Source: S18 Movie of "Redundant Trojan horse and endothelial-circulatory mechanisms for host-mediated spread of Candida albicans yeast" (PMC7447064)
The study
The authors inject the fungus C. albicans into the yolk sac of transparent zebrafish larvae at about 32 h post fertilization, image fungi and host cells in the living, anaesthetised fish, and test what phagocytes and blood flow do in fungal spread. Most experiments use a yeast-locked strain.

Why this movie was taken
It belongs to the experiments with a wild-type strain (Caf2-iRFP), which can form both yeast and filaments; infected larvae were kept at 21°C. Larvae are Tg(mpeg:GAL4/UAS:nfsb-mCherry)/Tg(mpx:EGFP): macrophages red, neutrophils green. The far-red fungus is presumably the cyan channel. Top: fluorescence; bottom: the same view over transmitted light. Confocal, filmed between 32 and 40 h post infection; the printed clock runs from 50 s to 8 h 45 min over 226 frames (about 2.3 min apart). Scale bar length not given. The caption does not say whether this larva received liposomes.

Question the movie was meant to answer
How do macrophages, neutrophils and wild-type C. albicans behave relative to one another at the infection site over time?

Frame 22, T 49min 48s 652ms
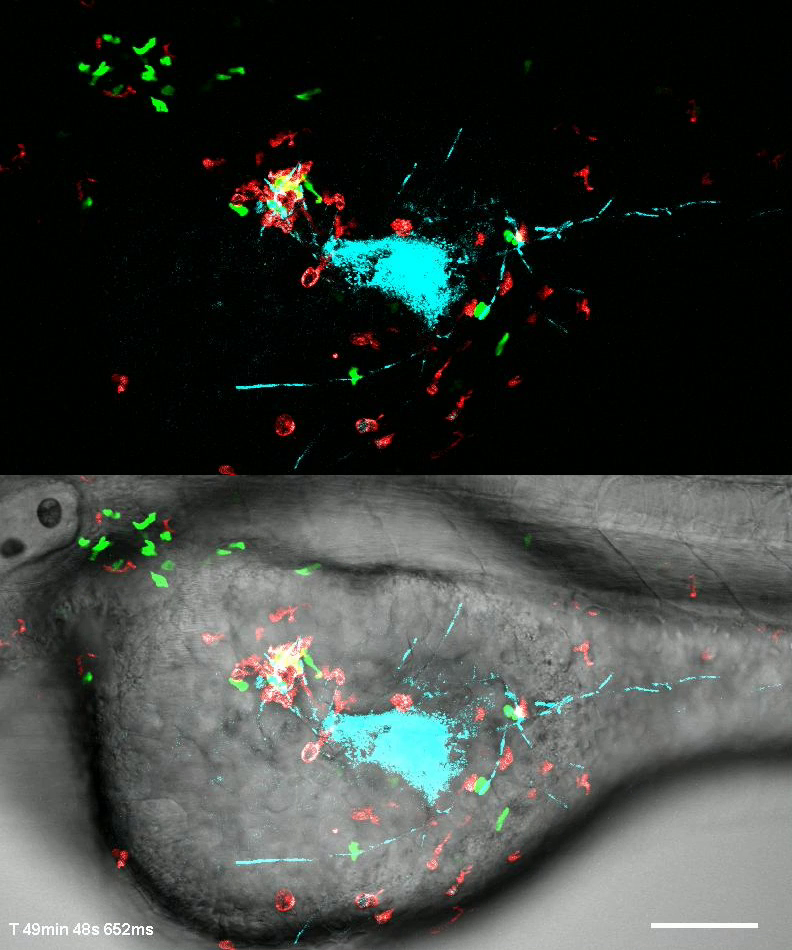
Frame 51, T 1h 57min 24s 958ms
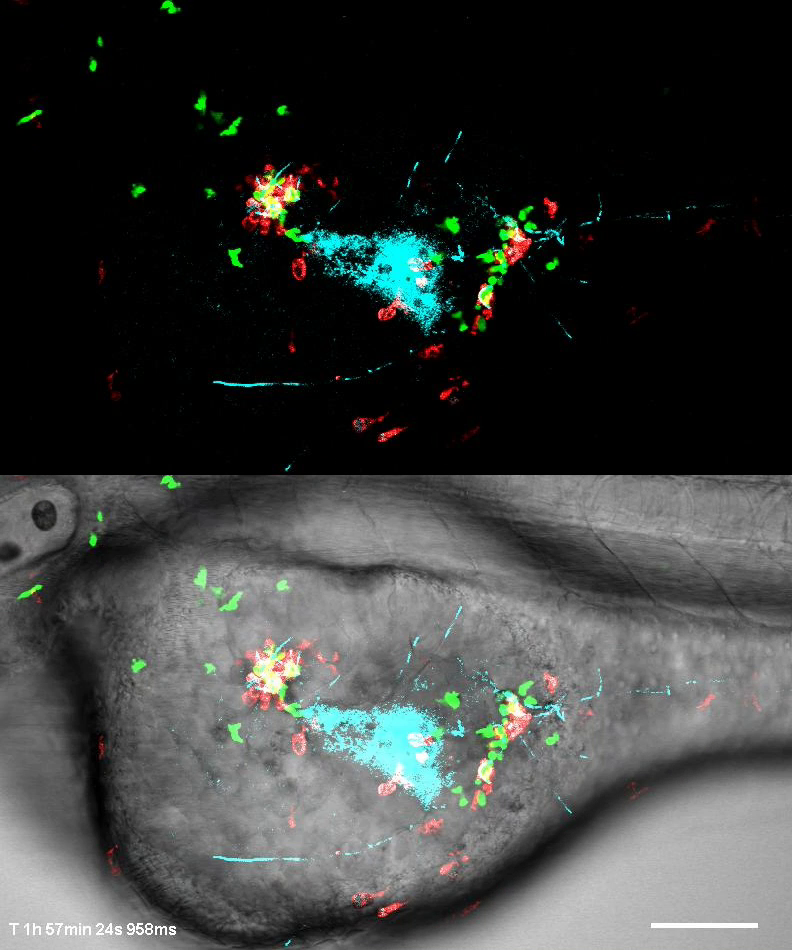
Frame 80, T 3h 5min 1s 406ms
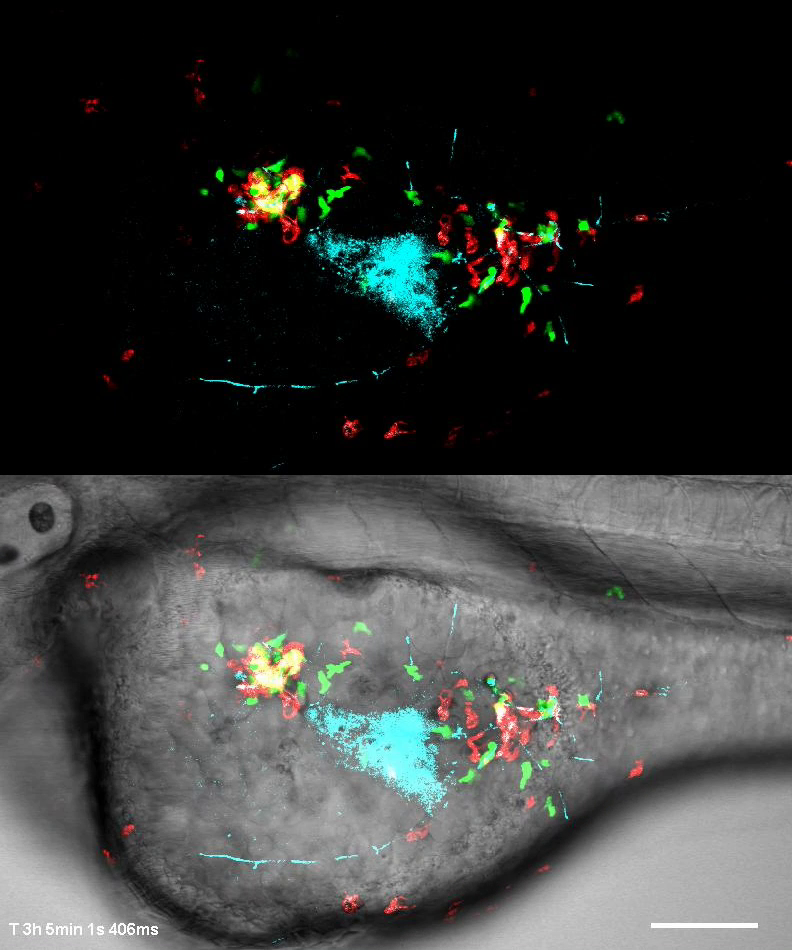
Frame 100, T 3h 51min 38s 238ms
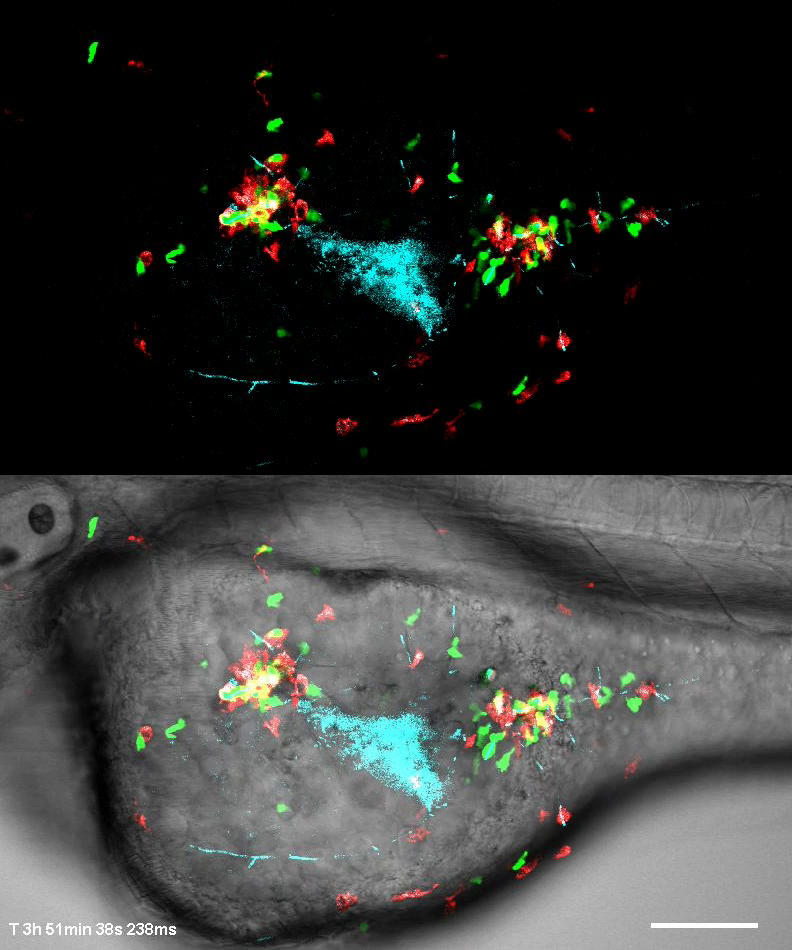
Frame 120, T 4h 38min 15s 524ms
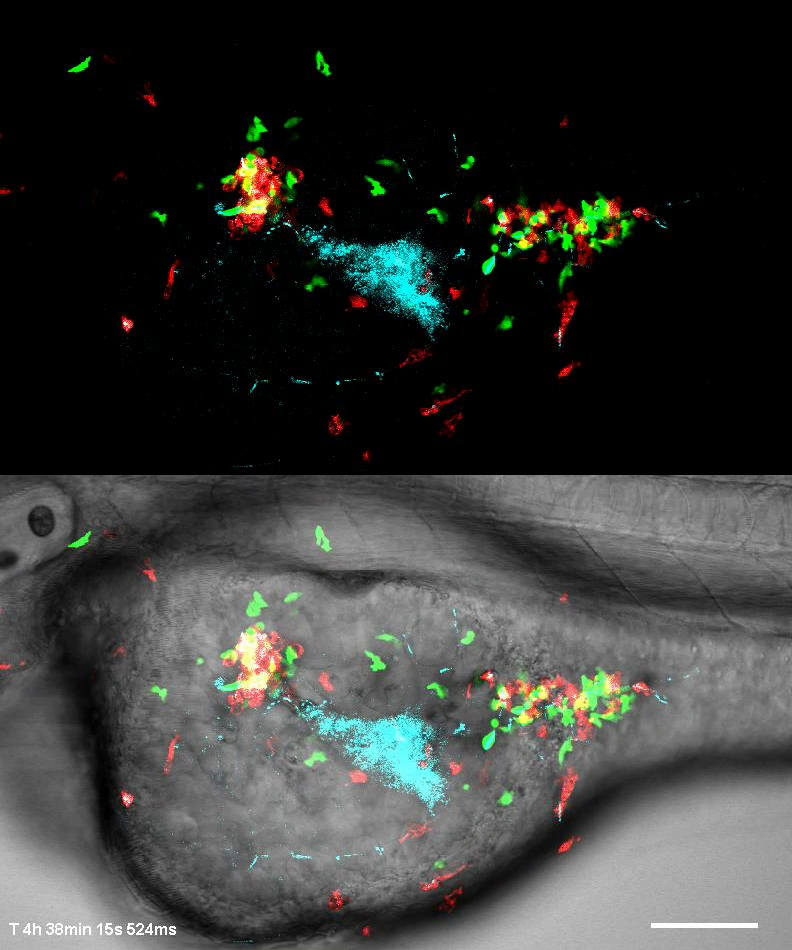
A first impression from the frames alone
One neutrophil seizes a hyphal end, the piece breaks off, and the cell holds it for over four hours before a swarm closes over the place. Frames: a neutrophil clamps the filament end at about 47 min, a gap opens behind it, the held piece curls into a compact iRFP signal within the cell outline (clear near frames 58-65 and 97-134), and the cell barely moves while its neighbours come and go in waves. It is overrun from about 5 h 20, and a dense swarm covers the place near 5 h 55. Established: neutrophils are usually brief visitors, and swarms in zebrafish wounds form around a pioneer neutrophil (PMC8298094). Inference: one cell may sever and compact a hypha, then become a swarm trigger when it is damaged. Breakage by the adjacent macrophages, and a change of cell while it was hidden (about 2 h 35-2 h 53), remain possible.

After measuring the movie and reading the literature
Neutrophil holds a loose hyphal piece for hours
In one infected fish, one neutrophil took hold of the end of a fungal filament that was already weak in places and stayed with the piece, creeping only slowly, for about four and a half hours while other neutrophils gathered first at a nearby branch point; what broke the filament is not known, and there is no evidence that this cell started the swarm.

What cannot be tested comes first: depth, cell death, septa and the cause of breakage are out of reach in this projection, and no other movie pairs motile labelled neutrophils with hyphae (0 of 4 opened). Everything below rests on one cell in one fish.

The long hold is real in the pixels. At about 45-50 min a neutrophil reaches the free end of a hypha and stops. Green signal is there in 113 of 113 frames from 22 to 134, with fungal signal in 110 (hand-guided window, no random-position control). Its longest automatic track moves 1.33 px per frame against a median near 5.5. It is slow, not fixed: it creeps about 50 px dorsally past a steady fungal landmark, later tracking is interrupted, and a strict persistence test finds it in 4 of 8 windows.

The piece bends to a C and later lies straight within the cell outline. Macrophages surround the pair during the bend, so the force cannot be given to the neutrophil alone. At about 1 h 28 a round green ball appears beside the body and stays over three hours, which makes a change of cell unlikely (inference).

Severing by this cell is not shown. One link is dim from the first frame and another stretch dims at frame 16, five frames before it arrives, with macrophages there. But that dimming partly recovers, the last beads go during the hold, and another neutrophil had touched the same stretch at frames 1-3. The order excludes no contributor.

Swarm triggering by this cell is not supported. The first swarm forms at the junction at frames 48-58. Against my reading, a second arrested neutrophil had been sitting there, so one of two arrested cells did lie at a swarm site; the two measured areas overlap late; and the holder's surroundings exceed the junction at frame 209. The holder is rimmed by macrophages, covered and no longer identifiable by 141-144, before the dense cover at 153-155, so a late contribution from its loss stays possible. Macrophage wrapping does not explain the delay, since it is almost absent over frames 87-134.

The source paper mentions such contacts only in general, and Fig 7 does not show this event. Nearest is folding of hyphae by macrophages in culture; rounded pioneers in fish wounds and swarm signalling on hyphae are known too. What is left is one long in vivo hold: a lead, not a mechanism.

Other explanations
1) This neutrophil severs the hypha alone: against, weak link before arrival and macrophages present; for, the weak stretch had partly recovered and the last beads vanish during the hold. About 15% as sole cause, about 40% that it contributes.
2) Projection overlap, no real hold: against, piece and cell bend and move together for over 110 frames; z and a random-position control are lacking. About 10%.
3) A different cell after crowding: against, body plus ball seen through it; for, automatic tracking is interrupted. About 15%.
4) Holder is the pioneer of the swarm: against, first swarm at the junction at 48-58, and over 4 h pass before dense cover. For, the other arrested neutrophil (1 of 2 counted) did sit where the first swarm formed, about 1 h 40 after it stopped, and neutrophils converge soon after the holder is rimmed by macrophages and lost. About 12% for this holder.
5) Focus or bleaching explains the gap: against, dimming at frame 16 is local; for, it partly recovers by frame 18. About 15%.

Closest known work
Nearest, PMC8053999 (passages read): macrophages fold C. albicans hyphae, often at septa, with damage and some breakage in culture. Same: bending and fragmentation by phagocytes. Differs: neutrophil plus macrophages in a living fish.
PMC8298094 (passages read): zebrafish wound swarms form round one arrested, rounded, non-apoptotic pioneer, joined about 36 min after arrest; balloon-like material released. Differs: over 4 h without a swarm centred on the holder; small persistent ball; no DNA label.
PMC12256248 (passages read): human neutrophils start swarm signalling a mean 4.39 min after attaching to C. albicans hyphae. Differs: calcium signal in vitro, not measured here.
PMC8428652 (read): neutrophils stretched around C. albicans hyphae in urine, static.
PMC6746390 (abstract only): neutrophil-to-macrophage conidial transfer in zebrafish; no transfer shown here.
Left as new: only one case of a hold over 4 h on a hyphal piece in vivo with a persistent round body beside the cell.

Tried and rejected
Severing by this neutrophil alone, and this cell as swarm trigger, are not supported. Macrophage cloaking as the reason for no swarm was dropped: red median 121, 240 and 144 px in frames 22-37, 38-53, 54-86, but 1 px in 87-134. Macrophages as the first cause of the weak link was also dropped, because a green cell touched that stretch at frames 1-3. Whole-frame drift became erratic after about frame 130, so a fungal landmark was used. Segmentation merged the cell with neighbours and the ball, so areas are not proof. iRFP in the piece stays bright (90th percentile 167-236) while a free ventral filament fades (p99.5 122 to 22): not used to claim survival, as depth, bleaching and green-to-cyan blending are uncontrolled. First kymograph gave no output (repeated as 22); a script failed (repeated as 39).

